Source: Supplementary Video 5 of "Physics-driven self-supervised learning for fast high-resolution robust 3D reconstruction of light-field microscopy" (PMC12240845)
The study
The authors develop SeReNet, a self-supervised neural network that reconstructs 3D volumes from scanning light-field microscopy images, and apply it to several living animals, including mice with liver injury.

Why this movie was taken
It is part of the drug-induced liver injury work. Wild-type C57BL/6J male mice received acetaminophen (600 mg/kg, intraperitoneal) 16 h before imaging (AILF model). Antibodies and dyes were then injected intravenously and the exposed liver was filmed in the living, anaesthetised mouse. In the matching figure, monocytes (Ly6C) are green, CD63+ endothelial cells (CD63) magenta and vessels blue (WGA in the legend; the methods list a CD31 antibody instead); the movie's colours are presumed the same. The figure shows maximum intensity projections of reconstructed volumes. The movie opens with a title card; later text and arrowheads mark numbered cells, e.g. "CD63+ EC #2" and "Monocyte #2". The panel layout is not known from the frames supplied. The text mentions about an hour of observation; frame interval and movie scale are not stated.

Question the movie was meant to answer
How do monocytes and CD63+ endothelial cells behave relative to each other over time in the injured liver?

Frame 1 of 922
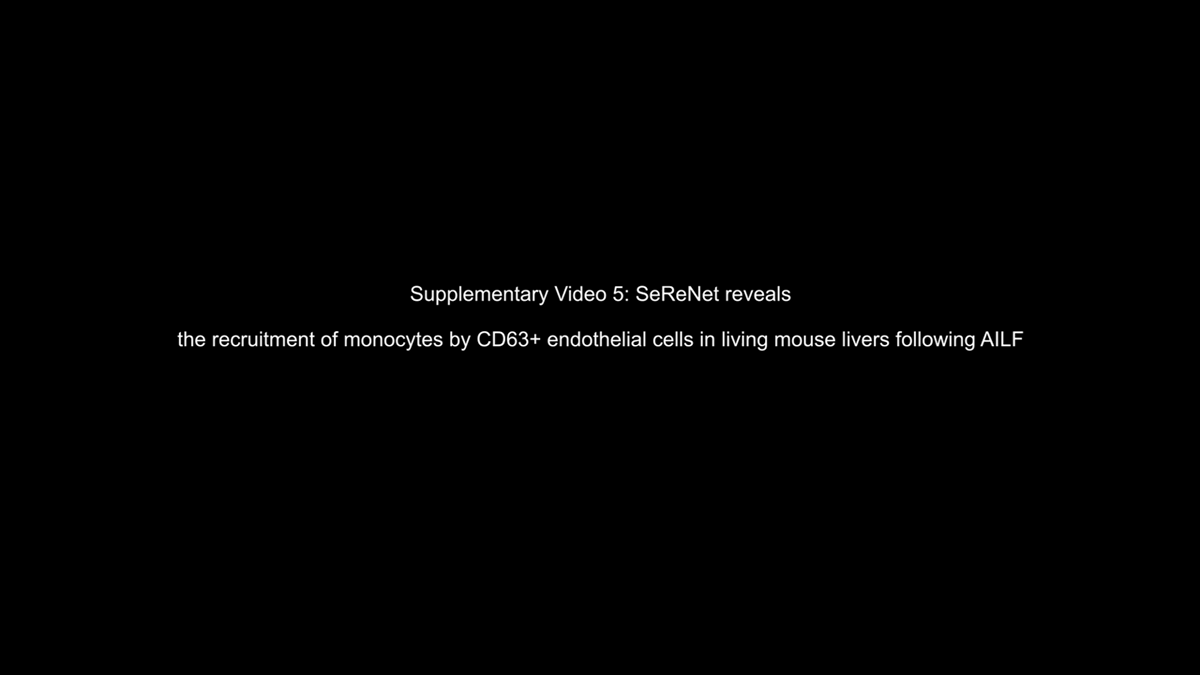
The system is the liver of a living mouse about 16 h after an acetaminophen overdose. Normally, blood percolates through sinusoids, narrow channels lined by thin, fenestrated endothelial cells that bring plasma close to the hepatocytes, while monocytes pass through or briefly patrol. In other work, pericentral hepatocytes convert excess acetaminophen to NAPQI, which exhausts glutathione, damages mitochondria and kills the cells. Their debris and chemokines such as CCL2 then draw Ly6C-high monocytes from the blood, which can inflame the tissue and later mature into macrophages that clear it.

The endothelium decides where these cells stop. CD63 is a tetraspanin of late endosomes and, in many endothelial cells, Weibel-Palade bodies; fusion of these stores with the plasma membrane exposes it, and it helps keep P-selectin on the surface to catch leukocytes. Antibody given intravenously should mainly report this blood-accessible CD63, so CD63+ cells are probably activated, though that is an inference.

This opening frame is only a title card, so the liver's state is known from the treatment, not yet seen. The title claims that CD63+ endothelial cells recruit monocytes. Supporting that would require monocytes to approach, linger at or return to these cells more than to neighbouring vessel wall; contact alone could reflect slow flow or chance.

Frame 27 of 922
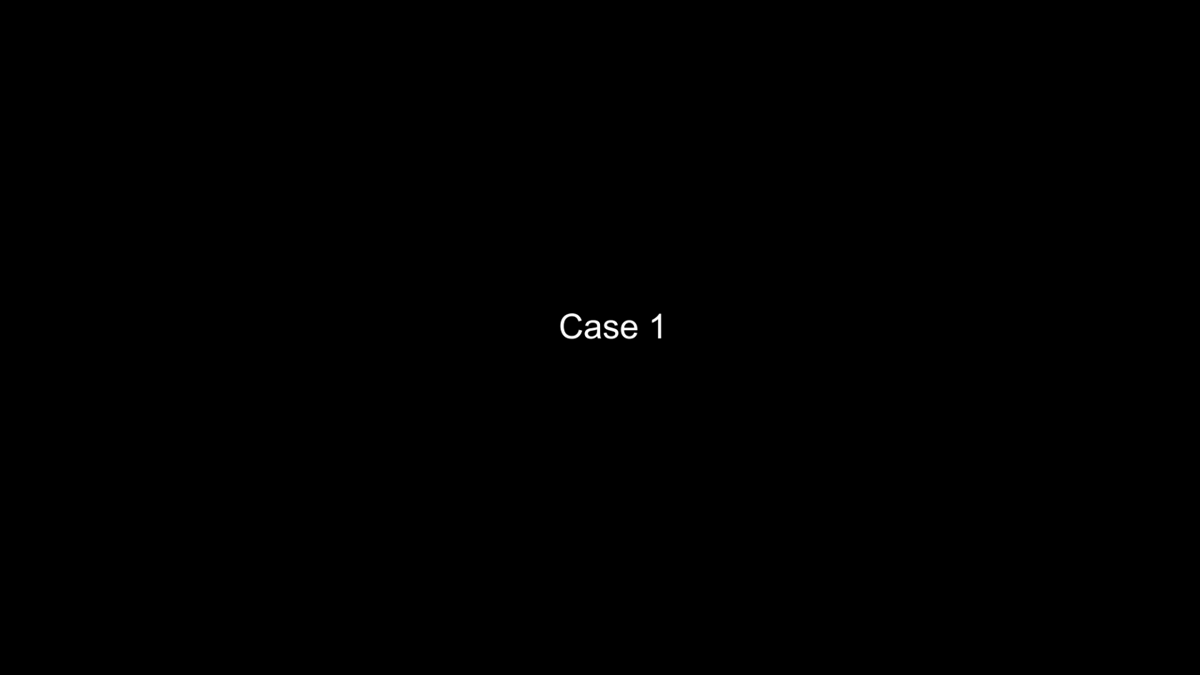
The liver is still out of view: a card reading "Case 1" has replaced the title, so no monocyte, endothelial cell or sinusoid can be assessed yet, and the gap between these frames is not biological time.

The numbering suggests that the encounters between monocytes and CD63+ endothelial cells will be shown as separate, probably hand-picked examples. That affects what they can prove. A single case can show how one monocyte behaves at one stretch of vessel wall, for instance whether it is swept past, crawls along the lining or arrests. It cannot show how often CD63+ cells hold monocytes compared with CD63-negative endothelium nearby. Within each case, the useful internal comparison will be whether other monocytes, or the same one earlier, move differently along wall that lacks CD63 signal.

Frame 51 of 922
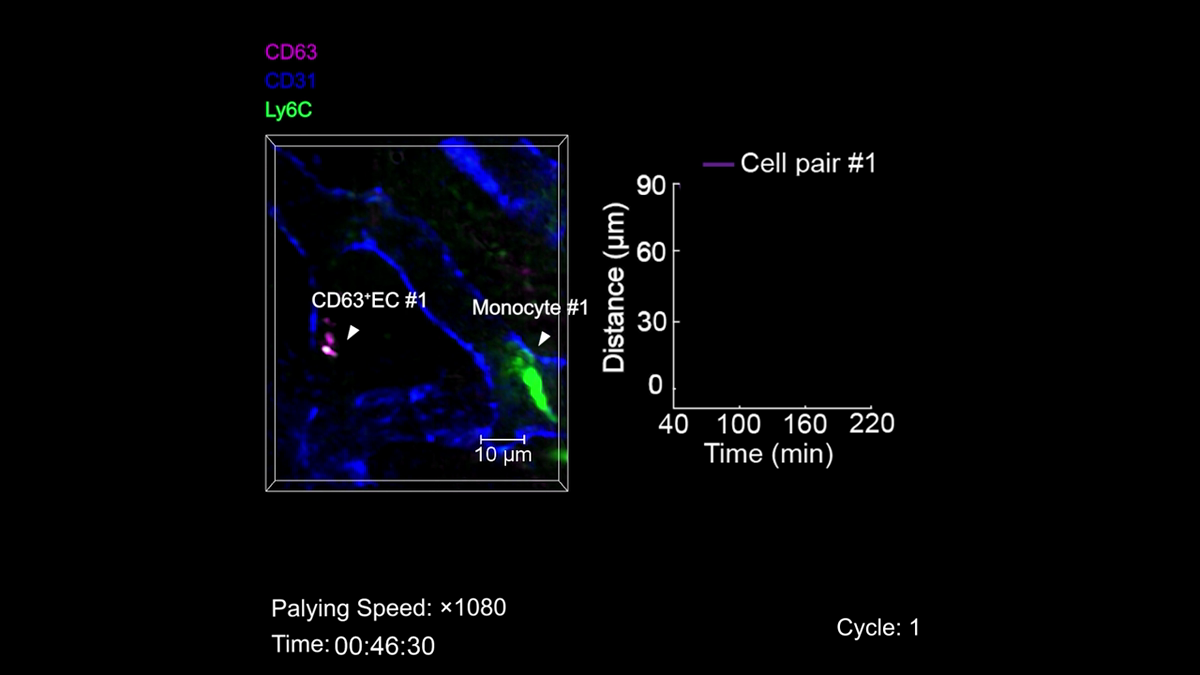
The injured liver is now in view at 46 min 30 s on the movie's clock, with monocyte #1 and CD63+ EC #1 still well apart, about 45 µm in projection. Monocyte #1 lies in a sinusoid outlined by CD31 (the legend settles the vessel marker). Its bright Ly6C body is stretched to roughly 15 µm and tapers at one end, a shape that fits a cell crawling along or squeezed against the wall rather than rounded in free flow; one time point cannot show movement or direction.

CD63 appears as a few small spots beside another stretch of CD31-positive wall, probably surface patches or antibody taken into endosomes. Activated platelets also carry CD63, so adherent platelets remain an alternative. The dark area between the pair is probably hepatocytes, so a monocyte staying in the vessels would need a longer, curved route. The still-empty distance plot runs to 220 min, allowing a long test of approach.

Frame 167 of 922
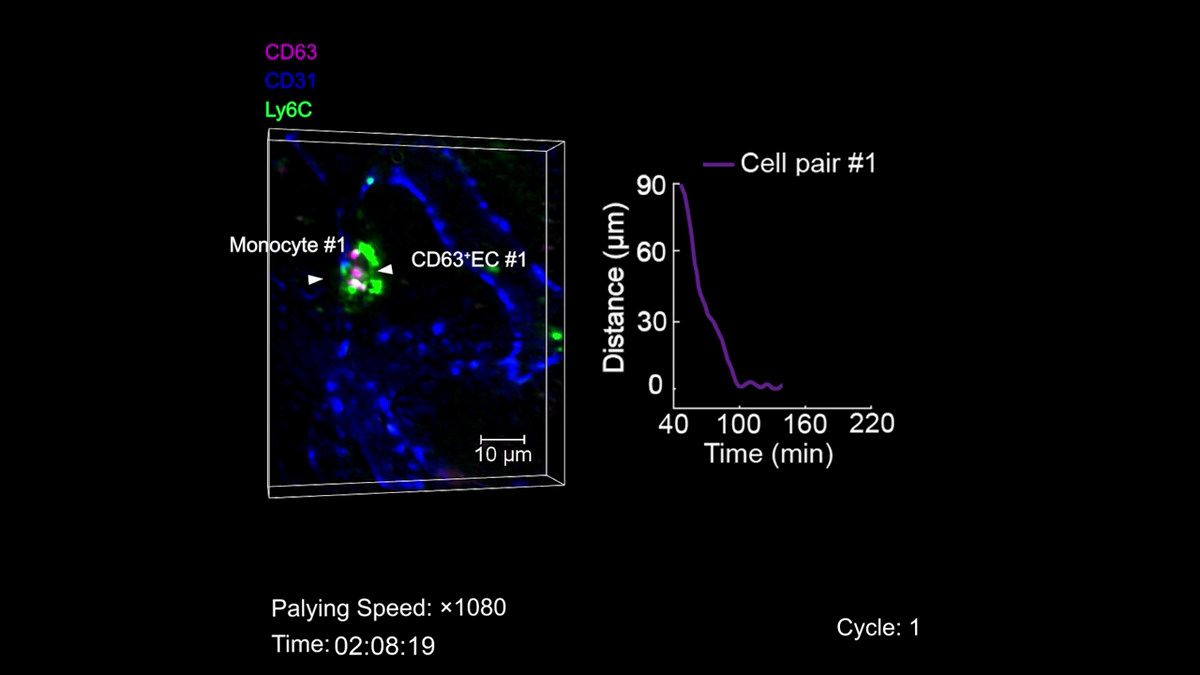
Monocyte #1 crawls along the sinusoid to CD63+ EC #1 and then stops there. Staying stretched against the CD31-positive wall, it follows the bend around the probable hepatocyte area, supporting the curved route. The plotted distance starts near 90 µm, about twice the straight gap in projection, so it may be measured along the path or include depth. It falls at about 3 µm/min at first, then slows to about 1 µm/min from the bend onward, reaching zero at about 1 h 36 min on the movie's clock. That is far too slow for passive carriage by sinusoidal blood and fits adhesive crawling, probably through integrins such as LFA-1 on ICAM-1. As its narrow tail lets go, small Ly6C beads stay on the wall behind it, probably torn membrane.

For about 30 min since, the distance has stayed near zero while the monocyte has changed from a spindle to an irregular, lobed cell around the CD63 spots. It has probably spread on the activated wall, although engulfing CD63-bearing platelets or debris, or being caught in a narrowing, remain possible. Having passed along CD63-poor wall without a comparable halt favours local retention, but does not prove attraction from a distance.

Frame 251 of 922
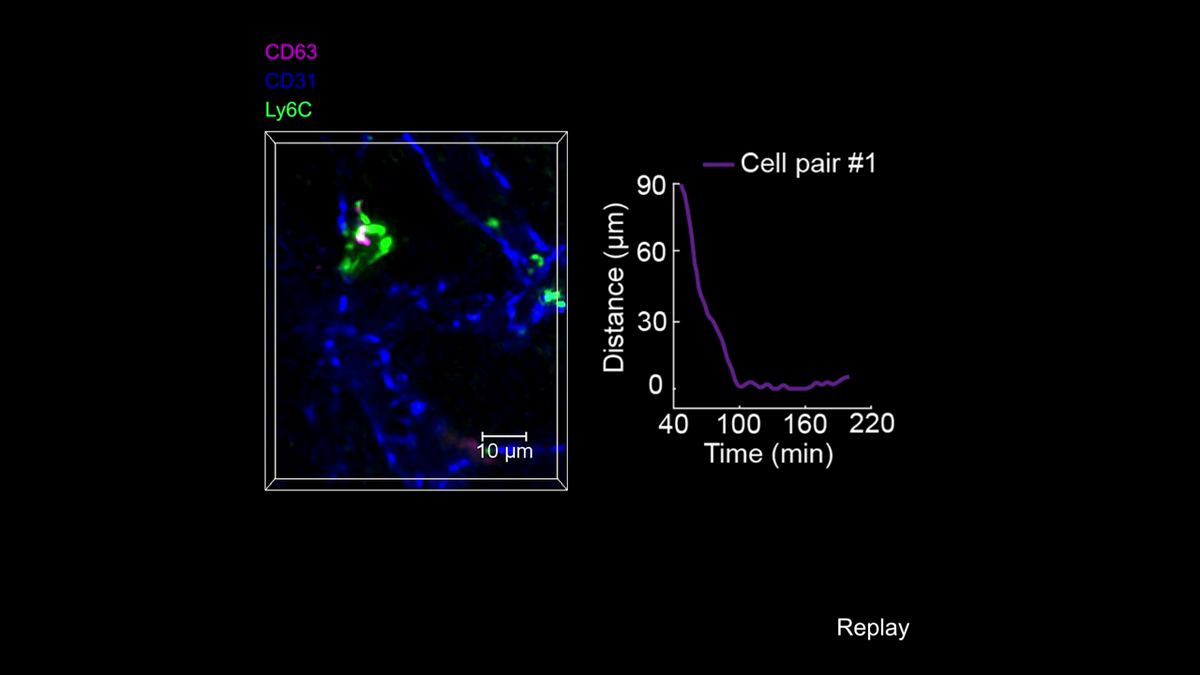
Monocyte #1 holds its place at CD63+ EC #1 while reshaping. It first spreads over the CD63 spots, tightens into a compact body by about 2 h 28 min, then sends out arms that form an open arc by 2 h 58 min. Anchored actin remodelling, as in probing of the wall, probably drives this. The separate CD63 spots come to overlap the monocyte and look like one patch with a thin extension, but the labelled stretch still spans only about 8–10 µm, so covering by the cell explains this better than endothelial remodelling.

The distance stays near zero until about 2 h 33 min, then creeps up to about 5 µm by 3 h. That is less than a cell length and the cells still overlap, so it shows a shift, not clear detachment. Much of the monocyte lies beside the CD31 line, but extravasation is unproven.

Other small Ly6C signals are visible far back along the sinusoid this monocyte came down. They lie where beads stayed behind its tail about an hour and a half earlier, so they are probably shed remnants rather than other monocytes held at CD63-poor wall.

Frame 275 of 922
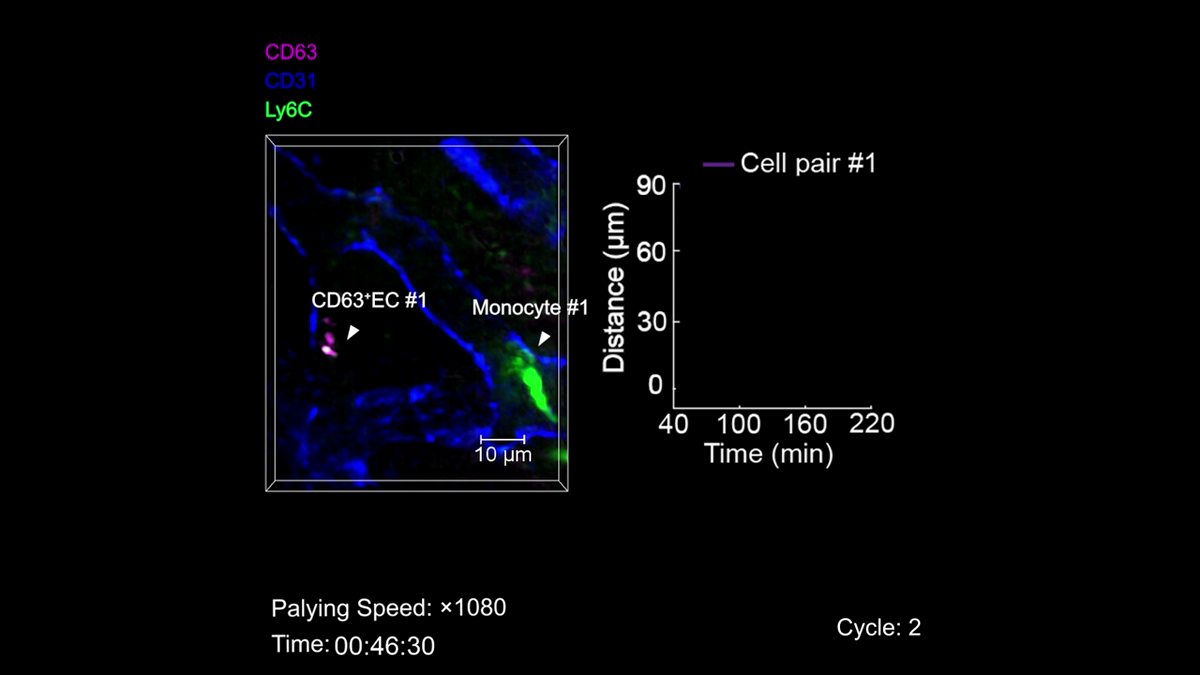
Monocyte #1 has not left CD63+ EC #1: the clock is back at 46 min 30 s for a second cycle, so this is the same encounter replayed, not a second test of recruitment.

Seeing start and end together does help. The CD63 spots already sit beside the CD31-positive wall while the monocyte is about 45 µm away, so this monocyte did not bring that signal; adherent platelets remain possible. The spots span roughly 8 µm at the start and 8–10 µm at the end, so the labelled structure has kept its size through the whole stay.

The small Ly6C bodies seen late lie on the stretch of sinusoid where the monocyte itself sits at the start and just ahead of it. That fits fragments it shed as it set off better than later arrivals. The CD31 outline, more continuous here, is beaded by the end; endothelial damage could do that, but so could antibody uptake, bleaching or drift in depth.

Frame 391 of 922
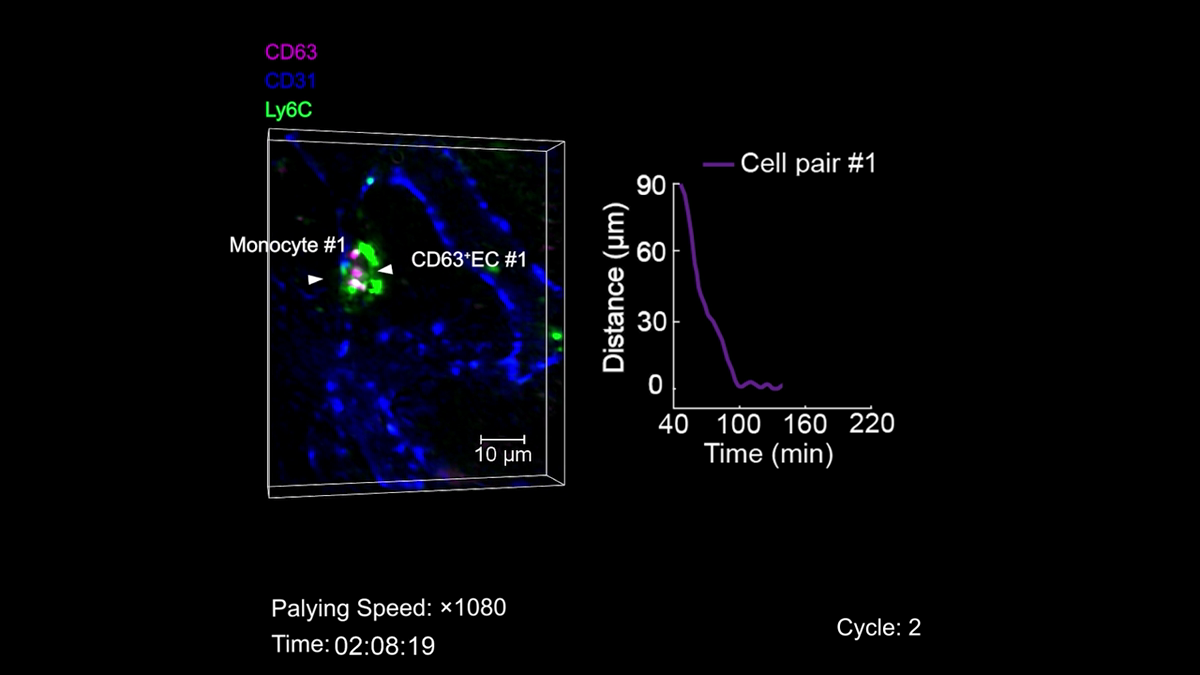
Monocyte #1 probably sheds membrane as it crawls toward CD63+ EC #1. This is the same encounter replayed, so it adds detail rather than a second example. From about 55 min Ly6C beads stay where its tail had been, and by 59 min another sits on the CD31-positive wall just behind its narrow tail. These beads keep their places relative to the CD63 spots while the main cell moves on; they dim at about 1 h 50 min, probably as the tissue shifts in depth, but are faintly back by 2 h 08 min. One more remains at the bend after it passes. Torn tail membrane, left by adhesions that release slowly, would explain this, though tiny separate cells or platelets could too. In another movie of this study, a Ly6G-labelled body left by a neutrophil in an injured liver is marked as a migrasome, which makes shedding plausible here.

The monocyte slows from about 3 to 1 µm/min around the bend, before contact, so vessel geometry or local adhesion may contribute. It then closes the last 30 µm steadily, stops, loses its spindle shape and flanks the CD63 spots on several sides by 2 h 08 min. Their pale cores predate contact, so they do not by themselves show uptake by the monocyte.

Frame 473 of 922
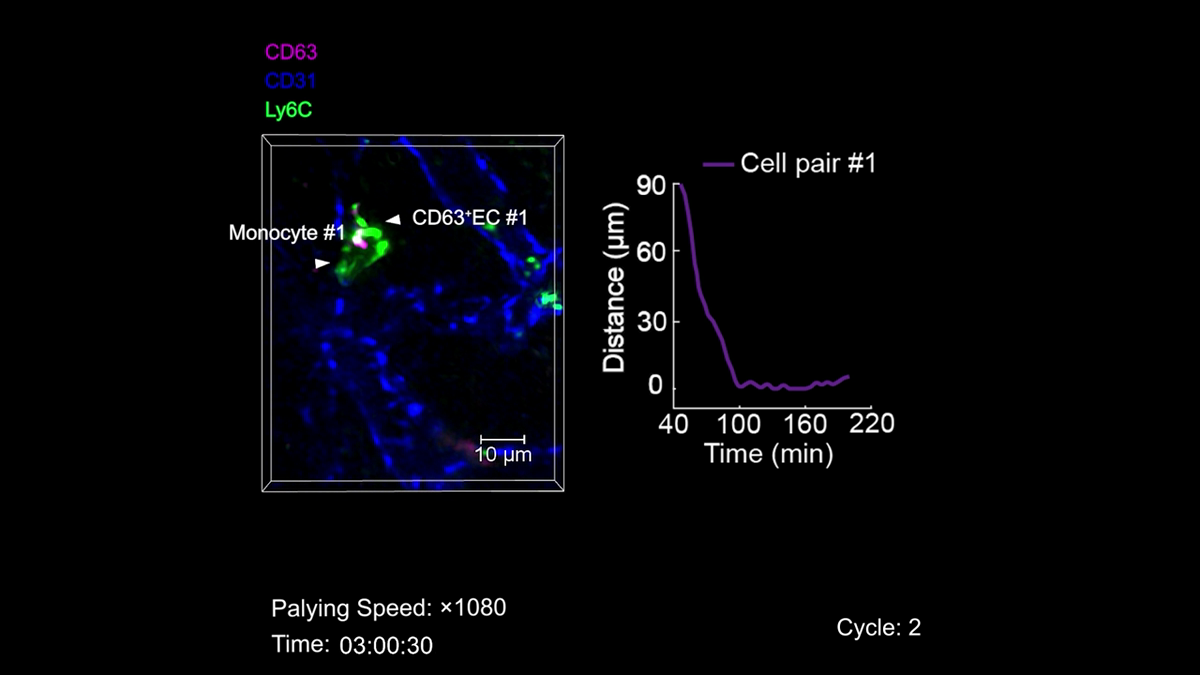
Monocyte #1 stays engaged with CD63+ EC #1 but changes from covering it to stretching past it. The replay makes the order clearer: the monocyte fills in around the CD63 spots by 2 h 18 min and tightens by 2 h 27 min. From 2 h 38 min it sends faint arms along the CD31-positive wall away from the bend, roughly its original heading, while part of it stays at the CD63 patch. This probably reflects protrusion against a held attachment, and may be a first attempt to crawl on.

A thin CD63 strand meanwhile lengthens back toward the bend and carries Ly6C near its tip by 3 h. It could be endothelial membrane pulled by the monocyte, or the monocyte's own tail carrying captured CD63. Opposite extensions would also raise the plotted distance to 5 µm without detachment.

The Ly6C beads on the sinusoid behind it keep their places to the end, about two hours after the cell moved off. Such persistence on the wall, at the same spots, fits anchored membrane remnants rather than cells arrested there.

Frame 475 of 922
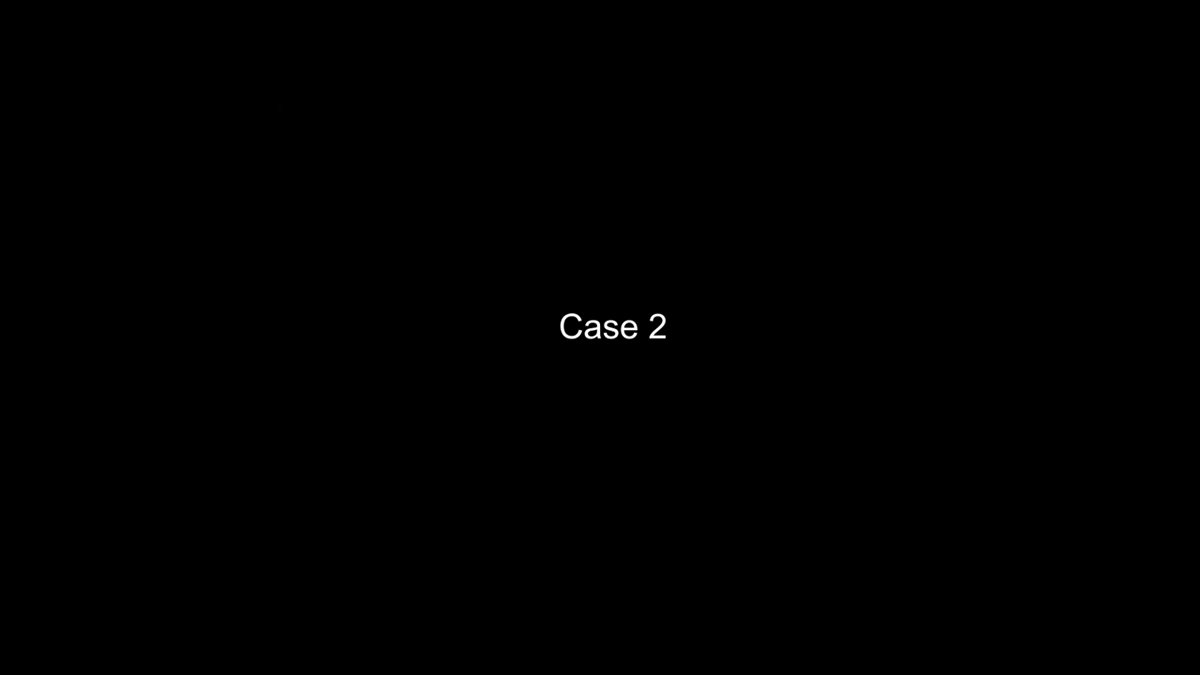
The liver is out of view behind a card reading "Case 2", so no cell can be followed here. Case 1 ends with monocyte #1 still overlapping CD63+ EC #1 at 3 h 00 min 30 s, so its stay of well over an hour is a minimum and its fate is unknown: it might have crawled on, crossed the wall or stayed.

A second pair can show whether slow crawling followed by arrest is repeatable, though probably still as a chosen example. The most useful test is whether the next monocyte slows only at CD63-bearing wall or, like monocyte #1, already slows at a bend. If it instead passes or leaves, CD63+ endothelium would look more like a temporary foothold than a fixed stopping point.

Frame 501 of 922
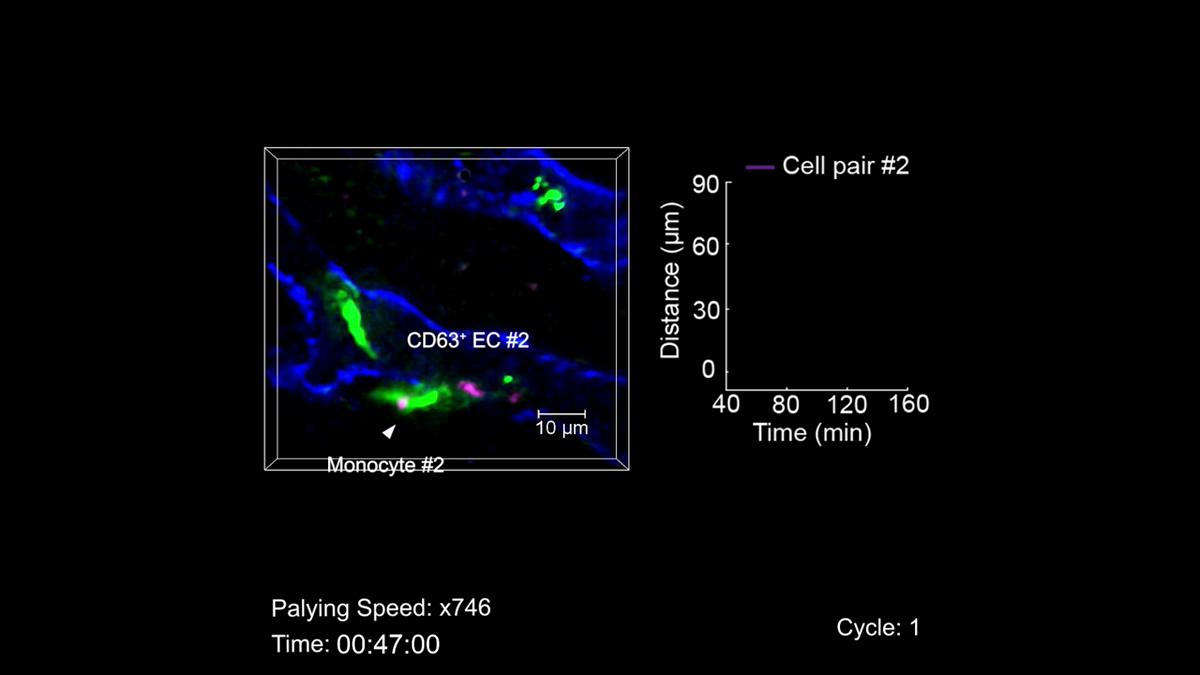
Monocyte #2 begins its encounter, at 47 min, already close to CD63+ EC #2. Its stretched Ly6C body, about 15 µm long, lies beside the CD31-positive wall, and the nearest large CD63 patch is only about 10 µm from its bright core. The shape fits adhesion or crawling, but one time point shows neither. Starting this near, the pair can test holding or departure better than long-range attraction.

One CD63 spot overlaps the monocyte itself. It could be endothelial membrane beneath it, an attached platelet, or the monocyte's own CD63 or antibody taken up through Fc receptors. A spot that travels with the cell would argue against fixed endothelium.

A second spindle-shaped Ly6C cell lies across the same vessel, and a lobed Ly6C cluster sits in the neighbouring one, both without obvious CD63. If these stay put, they would be useful comparisons, because CD63-poor vessel could then also hold monocytes.

